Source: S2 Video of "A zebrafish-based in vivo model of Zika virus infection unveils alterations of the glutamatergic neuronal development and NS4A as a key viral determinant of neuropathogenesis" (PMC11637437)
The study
The authors inject ZIKV (strain H/PF/2013, about 100 infectious particles) into the yolk of zebrafish embryos within two hours of fertilisation, and examine development, the brain and behaviour over the following days.

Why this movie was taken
It belongs to a touch-elicited escape test, in which larvae are touched and their swimming response is filmed, used as a readout of nervous system function. The larvae are 3 days post-fertilisation. Three conditions are listed, in this order: mock (injected with culture medium), ZIKV-injected, and ZIKV-injected with 100 µM NITD008, an inhibitor of the viral polymerase, added to the water four hours after injection. They are probably wild-type (TL line), though this is not stated for the movie. Plain transmitted-light view with no fluorescent marker, filmed with a phone on a stereomicroscope at 30 frames per second; a round field on black. The first and last frames carry no condition label, clock or scale bar, so where each condition begins is unsure, as is whether playback is real time.

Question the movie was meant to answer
How do larvae in each condition move when touched, and do the conditions differ?

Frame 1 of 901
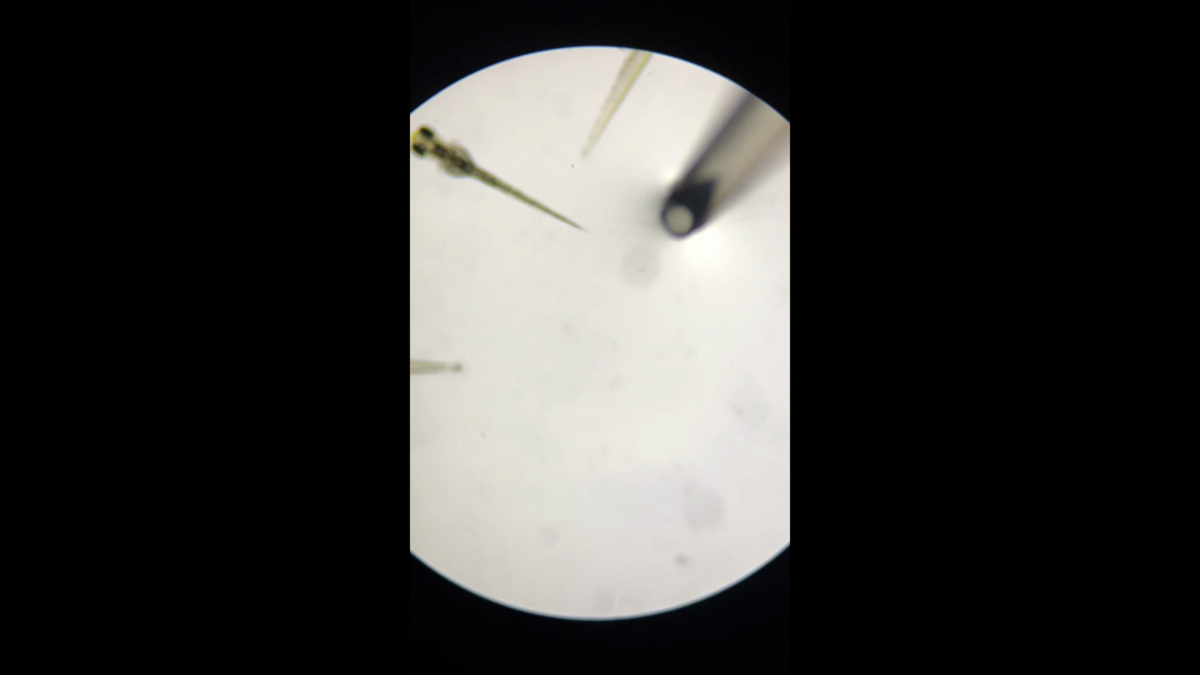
These are zebrafish larvae three days after fertilisation, an age at which a touch normally triggers a fast escape. From other work, Rohon-Beard neurons sense touch on the trunk and tail, and trigeminal neurons sense it on the head. They excite hindbrain reticulospinal cells, including the Mauthner cells, and spinal interneurons. Motor neurons on one side then contract the trunk muscle into a sharp bend while crossed inhibition silences the other side, and alternating tail beats carry the larva away. The first bend takes only about 10 ms, so at 30 frames per second the movie can show whether and how far a larva swims, but not the bend in detail. The test asks whether ZIKV weakens this chain, and whether blocking the viral polymerase with NITD008 preserves it. A poor response alone could not separate faulty sensing, brain or spinal circuits, muscle or general malformation.

At this moment the system is at rest and apparently untouched. The one larva in full view lies belly-down with a straight trunk, two pigmented eyes, and yolk bulging on both sides; only the tails of two others are visible. The probe, probably a pipette tip, is clear of all three. If the listed order holds, these are mock larvae.

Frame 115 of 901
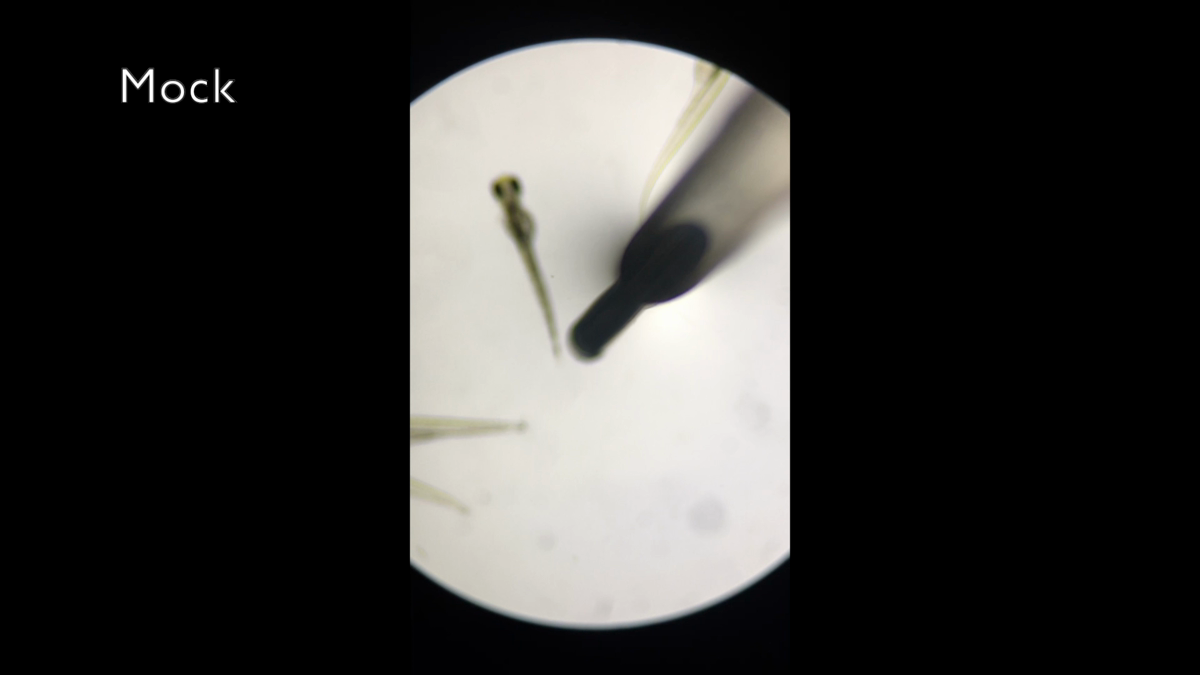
The touched mock larva has not yet produced an escape swim; the label confirms the uninfected condition. The larvae first shift together, so the dish was moved and none swam. The probe then reaches the tail tip of the larva in full view by frame 77, which should stimulate Rohon-Beard endings in the tail skin. From there to about frame 101 the tail swings with the advancing probe and the trunk pivots about a nearly still head, with no sudden bend and no headfirst travel. This is passive pushing. After the probe backs off slightly, the larva stays there with a faint tail curve.

Intact reflexes do not fire at every contact: touch neurons respond best to rapid skin deformation, so this slow push was probably a weak stimulus to the spinal and hindbrain circuit. One non-response in a control shows why a failed trial alone cannot be read as damage.

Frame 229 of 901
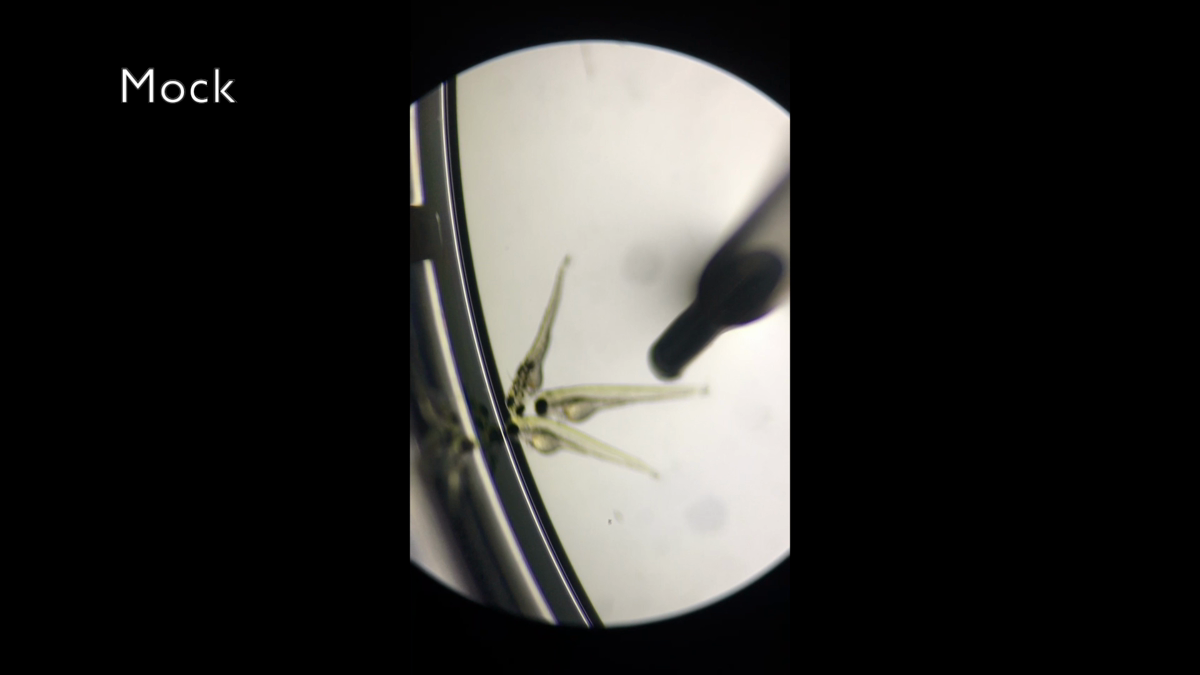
The touched mock larva now makes a fast headfirst escape swim, after further pushing of its tail. The probe first shoves the tail sideways while the head stays almost in place, so that swing again looks passive; the doubled trunk outline beside the probe is only bending of light at the raised water surface. At frame 159 the larva is still there. By frame 161 (about 0.07 s if playback is real time) only its tail is left at the field edge ahead of it, bent and smeared by motion. It has travelled more than a body length, while the probe hardly moves and the neighbouring tails stay still. So it swam: a strong tail beat drove it forward in the direction its head was pointing, as expected when spinal motor neurons fire in alternation after the touch.

The dish is then moved, and a group of three larvae resting against the wall comes into view. The darker, back-up one among them could be the escaper after a turn, but it could equally have been resting out of view all along. The group holds still as the probe nears another tail. Two lie on their sides, common at three days, before the swim bladder inflates.

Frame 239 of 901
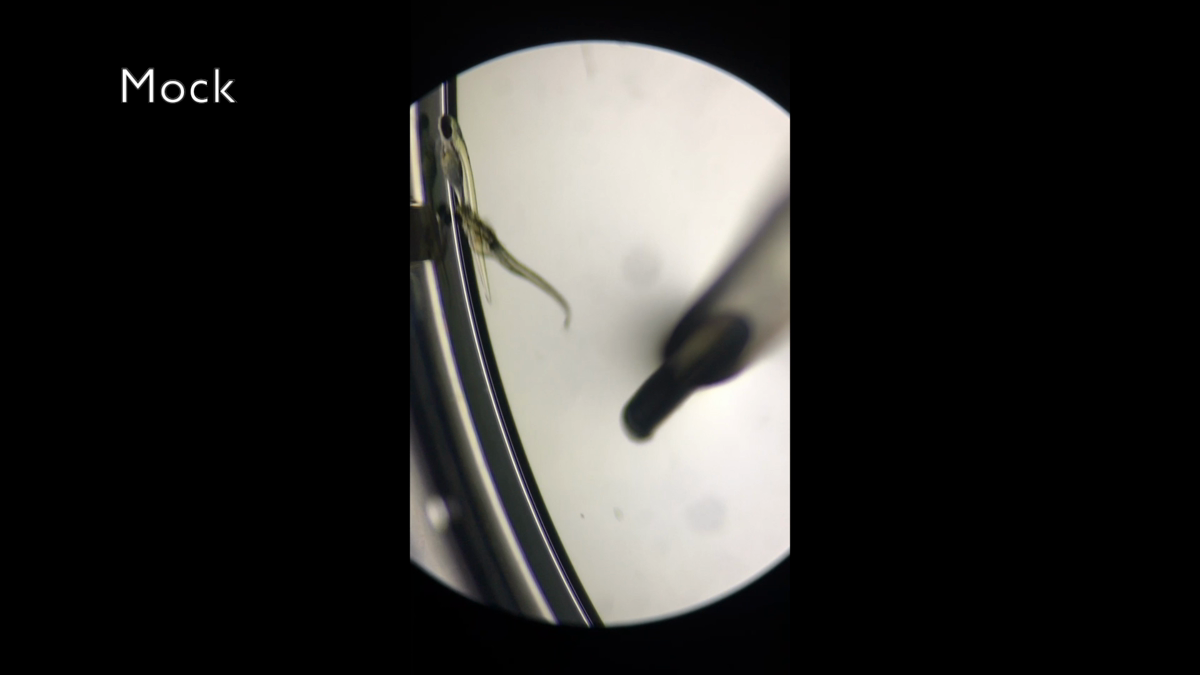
A touch to the tail now sets off a clear escape in the mock group. The probe rests against one larva's tail at frame 233 with all three still in place. By frame 235 (about 0.07 s later if playback is real time) all three are bent and smeared by motion, so the reflex ran from skin to muscle within that time. By frame 237 two lie farther along the wall, about a body length or more away. A smear running the other way along the wall at frame 235 suggests that the third swam off in the opposite direction. The wall and probe rule out carriage, since the wall stays put and the probe moves the other way. This brisk contact probably drove the Rohon-Beard cells harder than the earlier slow push.

The neighbours, not visibly touched, were probably recruited by collision or by the water jet from the first swimmer, sensed through skin or the lateral line. The darker larva, the one lying back-up, has nearly reversed its heading, as a strong one-sided bend would allow. By frame 239 the leader gains about another third of a body length, while the darker one stays in place with its tail curved, so the leader is still swimming but more slowly.

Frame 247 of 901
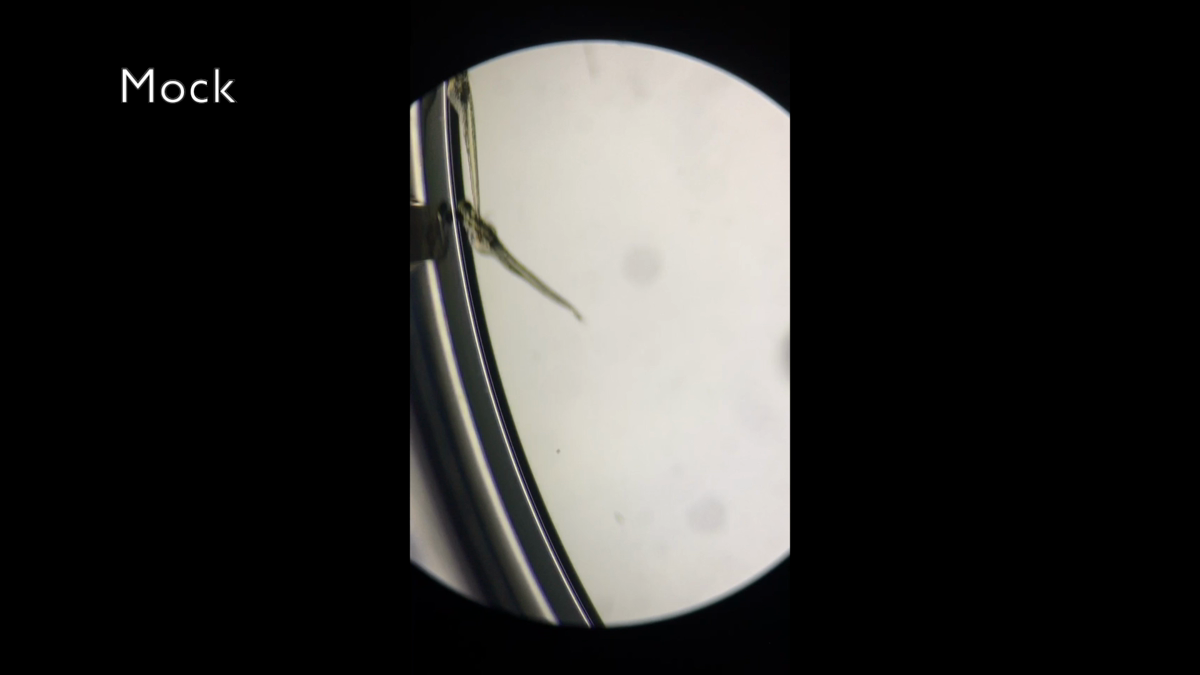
The leader pauses and then swims forward again along the wall with no new touch, then stops. It gains less than a tenth of a body length from frame 239 to 241, then about 0.3 body length by frame 245 (about 0.13 s if playback is real time). It also rolls from its side to back-up as it goes. A passive glide would keep slowing, so this surge probably reflects renewed tail beats, driven by the spinal rhythm circuit after the first bend, though contact with the darker larva could also have triggered it. A current from the probe is unlikely, because the wall and darker larva hardly shift. From frame 245 to 247 the leader barely moves.

The darker larva stays with its head against the wall while its curved tail straightens, most of it by frame 241. That fits trunk muscle relaxing after the last bend, with no further propulsion. The third larva remains unseen.

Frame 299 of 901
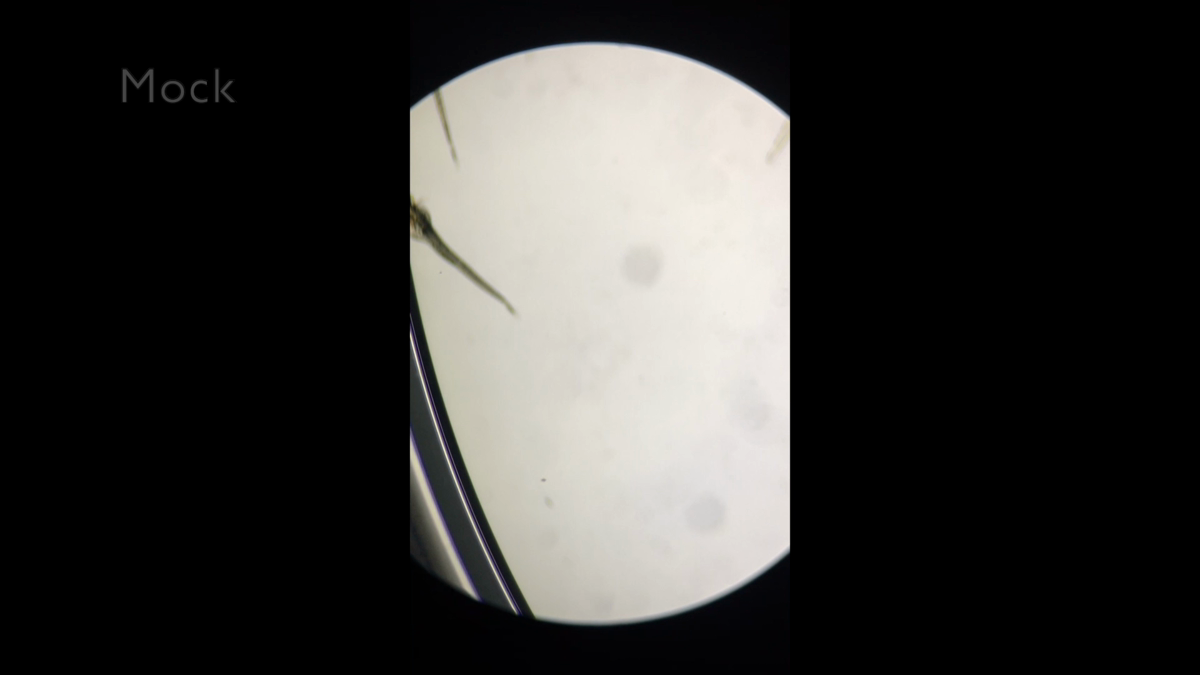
The leader swims one more short bout before the mock larvae settle into rest. At frame 249 it lies straight. At frames 251 and 253 its tail is swung out from the wall and its tip is smeared by motion while the body slides forward, and by frame 255 it is straight again, about a third of a body length farther on. The wall and darker larva do not shift, and the probe had already left, so these are active tail beats: a new bout of spinal swimming without a new visible touch.

Afterward the two larvae keep their spacing and travel with the wall, so the dish is being moved. A tail coming into view at the far side is most likely that of another mock larva whose tail was seen on that side from the start. It lies near the expected place with a similar orientation and took no part in the escape, which suggests that the recruitment of neighbours was local. The larva that left the group in the other direction is not seen again. This return to rest fits a brief, self-ending spinal swimming program. As the mock label fades, the control baseline is prompt escape to brisk touch, with variable response to slow pushing.

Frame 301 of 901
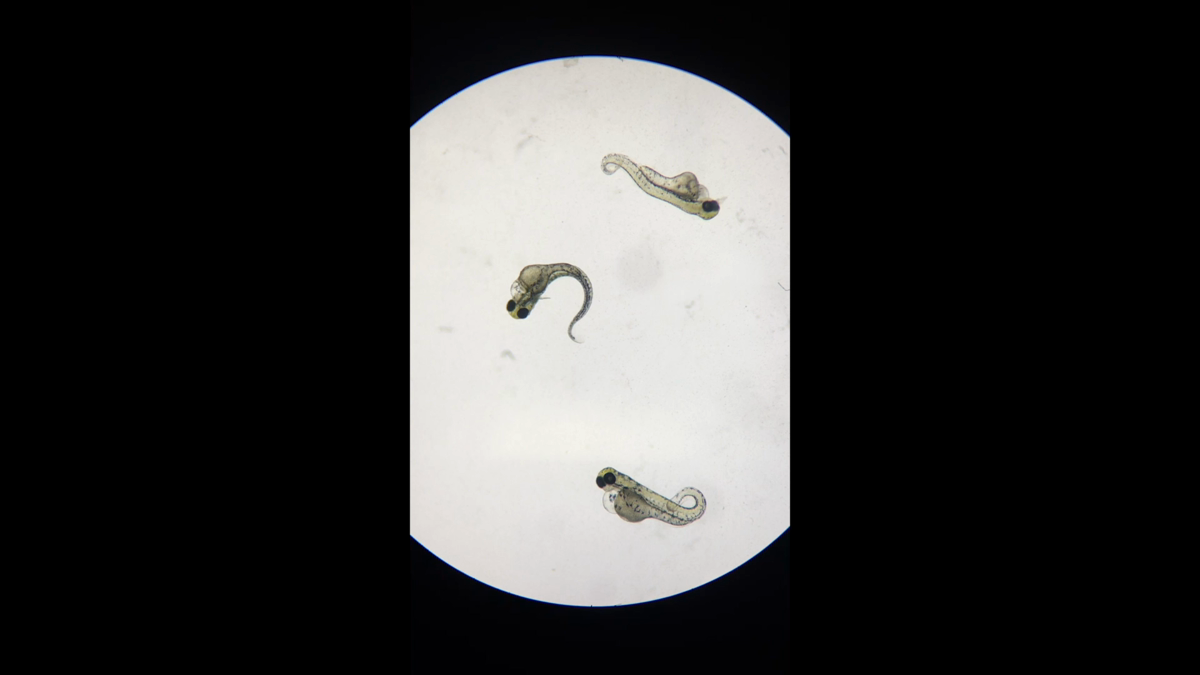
The scene has cut to a new group of larvae, presumably the ZIKV-injected ones given the listed order, although no label has appeared yet. All three are malformed, unlike the straight-bodied mock larva. Their tails bend strongly, apparently toward the back, and two end in a tight hook. A clear, swollen sac between head and yolk looks like pericardial oedema, and the yolk remains bulky. No probe is in view, so these shapes are probably fixed axial defects rather than escape bends, though one resting view cannot prove it.

Pericardial oedema usually reflects poor heart function or fluid balance, while a curved axis can arise from disturbed notochord, muscle or cerebrospinal fluid signalling. Which of these infection affects is not shown. Dark eyes and trunk pigment cells show that much development continued. A hooked tail would push water poorly even if touch neurons and spinal circuits fired, so weak swimming here could be partly mechanical.

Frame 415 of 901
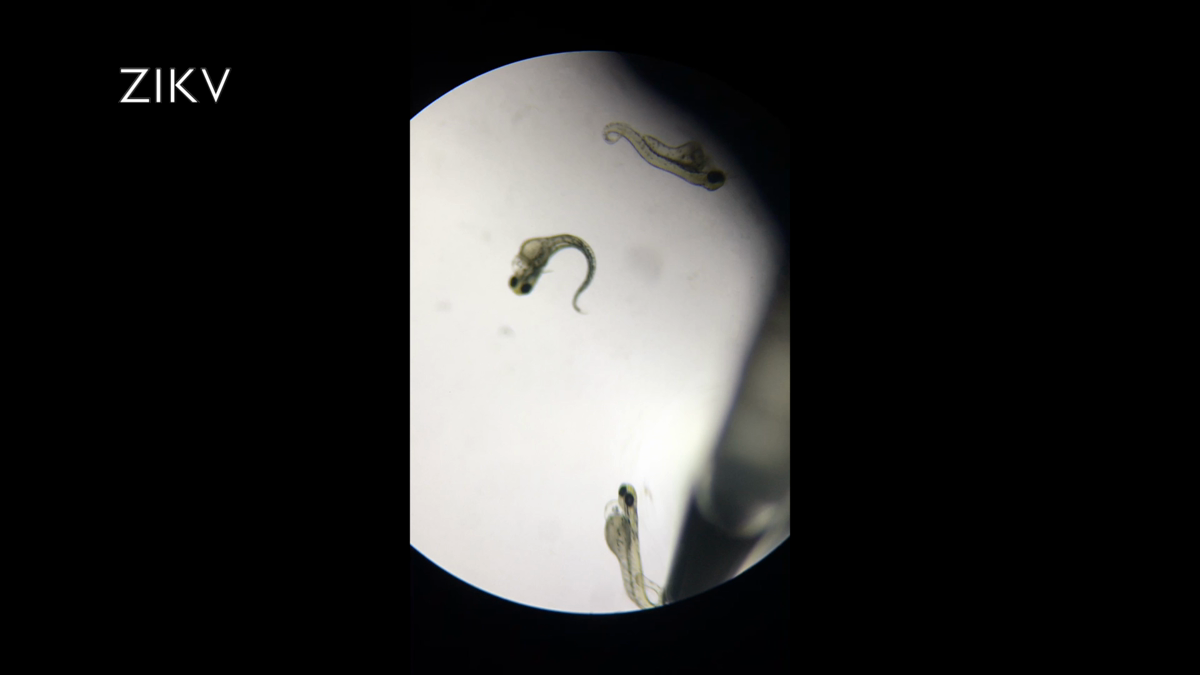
The touched larva, now confirmed by the label as ZIKV-infected, shows no escape swim to its first contact. The probe reaches the back of its trunk by about frame 385 and keeps pushing. The larva first shifts bodily with the probe while its neighbours, after allowing for the dish shift, do not move at all. As the probe slides toward its tail, it pivots about its yolk until frame 411, always at the probe's pace. An escape should carry it away headfirst and faster than the probe, so this is passive displacement.

The contact should deform skin innervated by Rohon-Beard neurons, but slow pushing also failed at first in the mock group. A sensory, circuit or muscle deficit therefore cannot yet be claimed. The other two larvae, untouched and farther away, stay still.

Both untouched larvae keep their curves for nearly 4 s if playback is real time, and the touched one's tail hook persists before and during contact. Escape bends relax in a fraction of a second, so this strengthens the reading of fixed axial malformation.

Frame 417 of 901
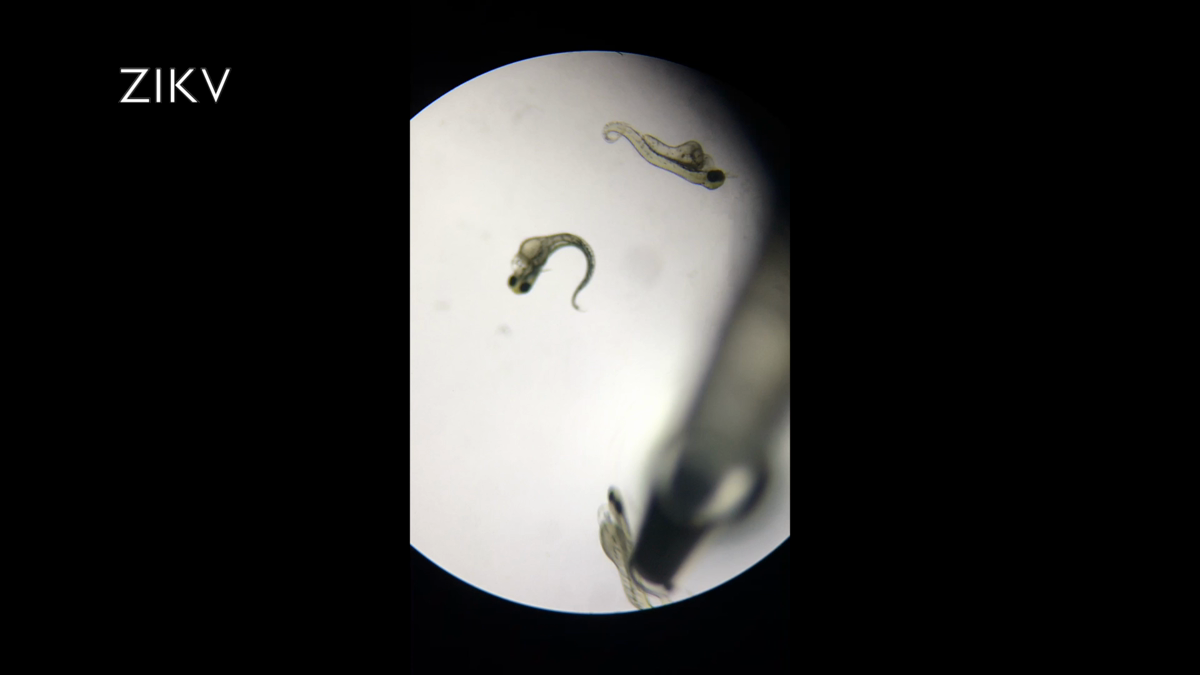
The infected larva now probably receives a firmer touch on the back side of its trunk, and it still does not swim off. Within about two frames (roughly 0.07 s if playback is real time) the probe swings in over the trunk behind the yolk, while the two untouched larvae hardly move. The head and yolk appear tilted away from the probe and the eyes are drawn out into one dark patch. Much of this is probably bending of light at the water surface pulled up around the probe, which earlier doubled the outline of a resting mock larva, so it cannot be read as a roll or a bend of the body.

Pushing could add to the tilt. A first escape bend away from the touch is also possible, because that reflex can start within about 10 ms and would fit between frames, but nothing here requires it. This faster skin deformation should excite Rohon-Beard neurons more strongly than the earlier slow push, making it a fairer test, but too little time has passed to call it a failed response.

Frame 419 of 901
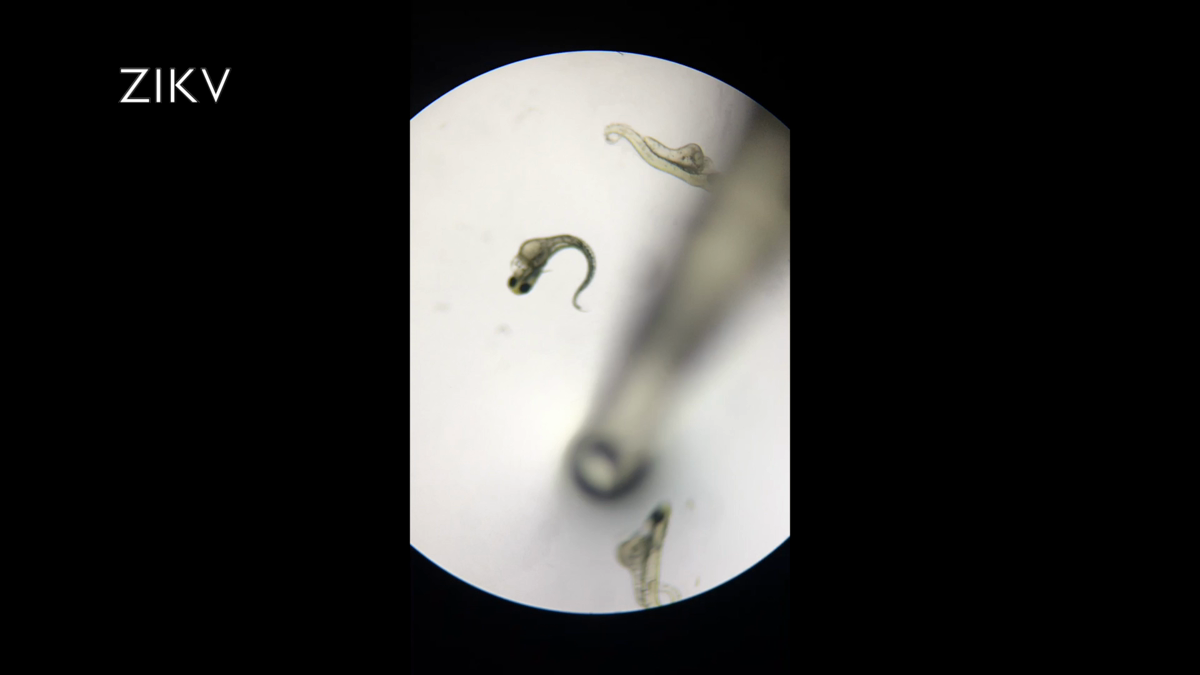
The infected larva has not swum away from the firm touch. Its head appears to swing back toward the touched side as the probe lifts out, but this is not good evidence of movement: between frames 415 and 419 a speck of debris beside the head shifts the same way, and by more than the head does. Stirred water and light bent by the water surface as the probe lifts would move both. The same distortion can explain why only one eye shows, so neither a roll nor an active trunk bend can be claimed.

The tail end stays near where it was and the untouched larvae hardly shift, so there is no headfirst travel within two to four frames (about 0.07-0.13 s if playback is real time) of the firm touch. Mock larvae were already bent and moving within about two frames of contact, which makes an effective escape less likely here. Failure could lie in sensing, in the spinal and hindbrain circuits or in muscle, and the malformed tail alone would weaken any thrust.

